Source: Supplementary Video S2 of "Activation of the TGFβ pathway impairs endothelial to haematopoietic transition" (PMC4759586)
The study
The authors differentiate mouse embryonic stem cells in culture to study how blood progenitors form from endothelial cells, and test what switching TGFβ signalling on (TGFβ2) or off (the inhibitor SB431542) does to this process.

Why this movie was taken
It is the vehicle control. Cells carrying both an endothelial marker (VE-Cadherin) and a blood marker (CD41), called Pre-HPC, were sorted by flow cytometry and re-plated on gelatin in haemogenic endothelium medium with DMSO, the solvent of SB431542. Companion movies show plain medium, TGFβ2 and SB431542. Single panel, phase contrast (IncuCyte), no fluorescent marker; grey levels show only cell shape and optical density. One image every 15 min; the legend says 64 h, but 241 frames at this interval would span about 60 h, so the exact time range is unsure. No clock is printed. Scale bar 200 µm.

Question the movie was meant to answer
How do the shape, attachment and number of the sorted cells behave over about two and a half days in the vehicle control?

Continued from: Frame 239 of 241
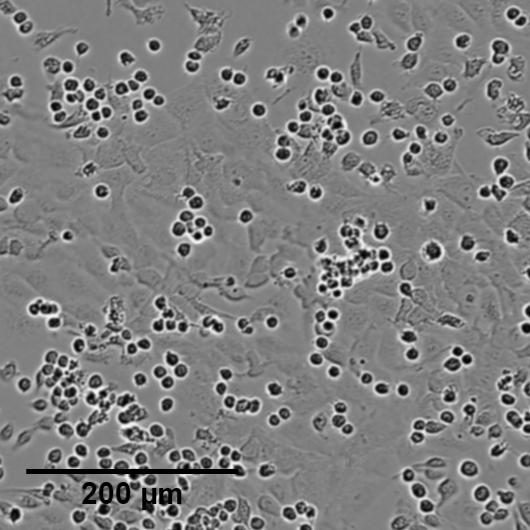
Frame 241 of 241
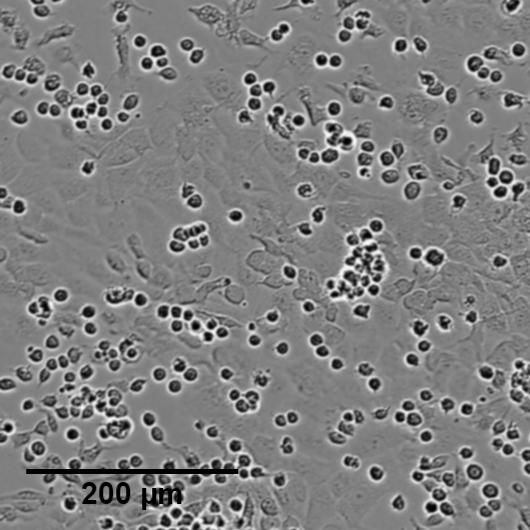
The culture ends with two coexisting populations: a broad adherent layer and many compact cells still exchanging weak contacts, with no clear rise in number over these 30 minutes. The upper-margin pack tightened into a stacked ball within 15 minutes, then opened into short rows, while the pile over the old mound held together. The dense left clumps partly loosened into mostly intact cells, so stacking explains some of the irregular bodies I suspected were dying, though a crowded core remains unresolved.

A long adherent cell stood above the right-hand sheet for one frame and then lost that shape, consistent with fast protrusion and retraction. The large round cell there remains undivided after 30 more minutes, with a smaller cell now beside it.

Overall, the DMSO control permits net expansion of compact cells, probably through division and release, without exhausting the adherent layer. Shape alone cannot prove blood or endothelial identity, or how DMSO compares with the other treatments.

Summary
Pre-HPCs sit between endothelium and blood. In other work, they complete the transition by loosening junctions and matrix contacts, then rounding up. Under DMSO, sparse spindle and polygonal cells spread and built cohesive islands during the first 7.5 h (frames 1–31), while many initial round bodies stayed inert, so those were probably dying or unattached. Until about 15 h (frame 61), the groups stretched, contracted and rejoined reversibly.

Late in the 15–22.5 h interval (by frame 91), clusters of compact refractile cells gathered at island edges. They then multiplied through 22.5–45 h (frames 91–181). Division contributed: at least six isolated round cells were each replaced within 15 minutes by two smaller, touching cells. Release from the islands probably added more. The adherent sheets were not consumed: they merged into one broad layer by about 49 h (frame 196).

Afterwards the compact cells mainly clustered and dispersed within tens of minutes. Their number still rose slowly, by roughly a fifth between frames 204 and 241, which short intervals hid. Some cells broke up, plausibly by apoptosis, yet the population still grew.

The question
For this field, the movie clearly shows the broad behaviour. Shape changes from a sparse mixture of spread and round cells (frame 1) to two coexisting forms, flat adherent cells and abundant compact round cells (frames 151, 204, 241). Both expand. An approximate automated count of refractile round cells gives about 20–30 up to 15 h, many of them inert, 80 at 30 h, 125 at 45 h and 200 at the end; stacked piles are undercounted.

Attachment is answered only partly: rapid neighbour exchange (frames 196–241) suggests weak adhesion, but fully floating cells could leave the field unseen. Division is seen, but its share against release and immigration is unknown, and identity is unproven.

In the companion movies, the same count ends near 100 in plain medium, 10–15 with TGFβ2, where flat, spindly cells take over, and 400 with SB431542. DMSO therefore does not prevent the expansion. Each condition is one field with its own starting density, so this is a direction, not a measured effect. SB431542 inhibits ALK5, but cultures beyond 24 h have been reported to raise Smad2/3 phosphorylation (PMC9162451), so reading it as simple pathway loss needs care.

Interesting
1. The refractile pile over the old mound travelled about 130 µm in one direction between frames 204 and 241, about 9 h. Specks on the substrate stayed within a few µm while the pile moved about 30 µm (frames 202–211), and the layer as a whole did not shift uniformly, so field drift does not explain it. The pile may crawl as a group or ride on locally moving flat cells. Confidence is high for the displacement and low for its cause. Nuclear tracking of both layers would test this.

2. Smooth circular outlines about 20 µm across repeatedly appeared and vanished among flat cells (frames 219–241), sometimes within 15 minutes. They could be transient doming, ruffling, overlap or large vacuoles. I am confident they recur, but not of their cause. Membrane and actin reporters, confocal sections and a fluid-phase dye would separate these.

3. Compact cells formed tight clusters that dissolved within 15–60 minutes while neighbouring groups did the opposite (frames 199–241). This probably reflects weak, locally controlled adhesion between motile cells. Confidence is moderate, since some bulk movement remains possible. Single-cell tracking with CD41 and VE-Cadherin labels, and integrin or cadherin blockade, would test it.

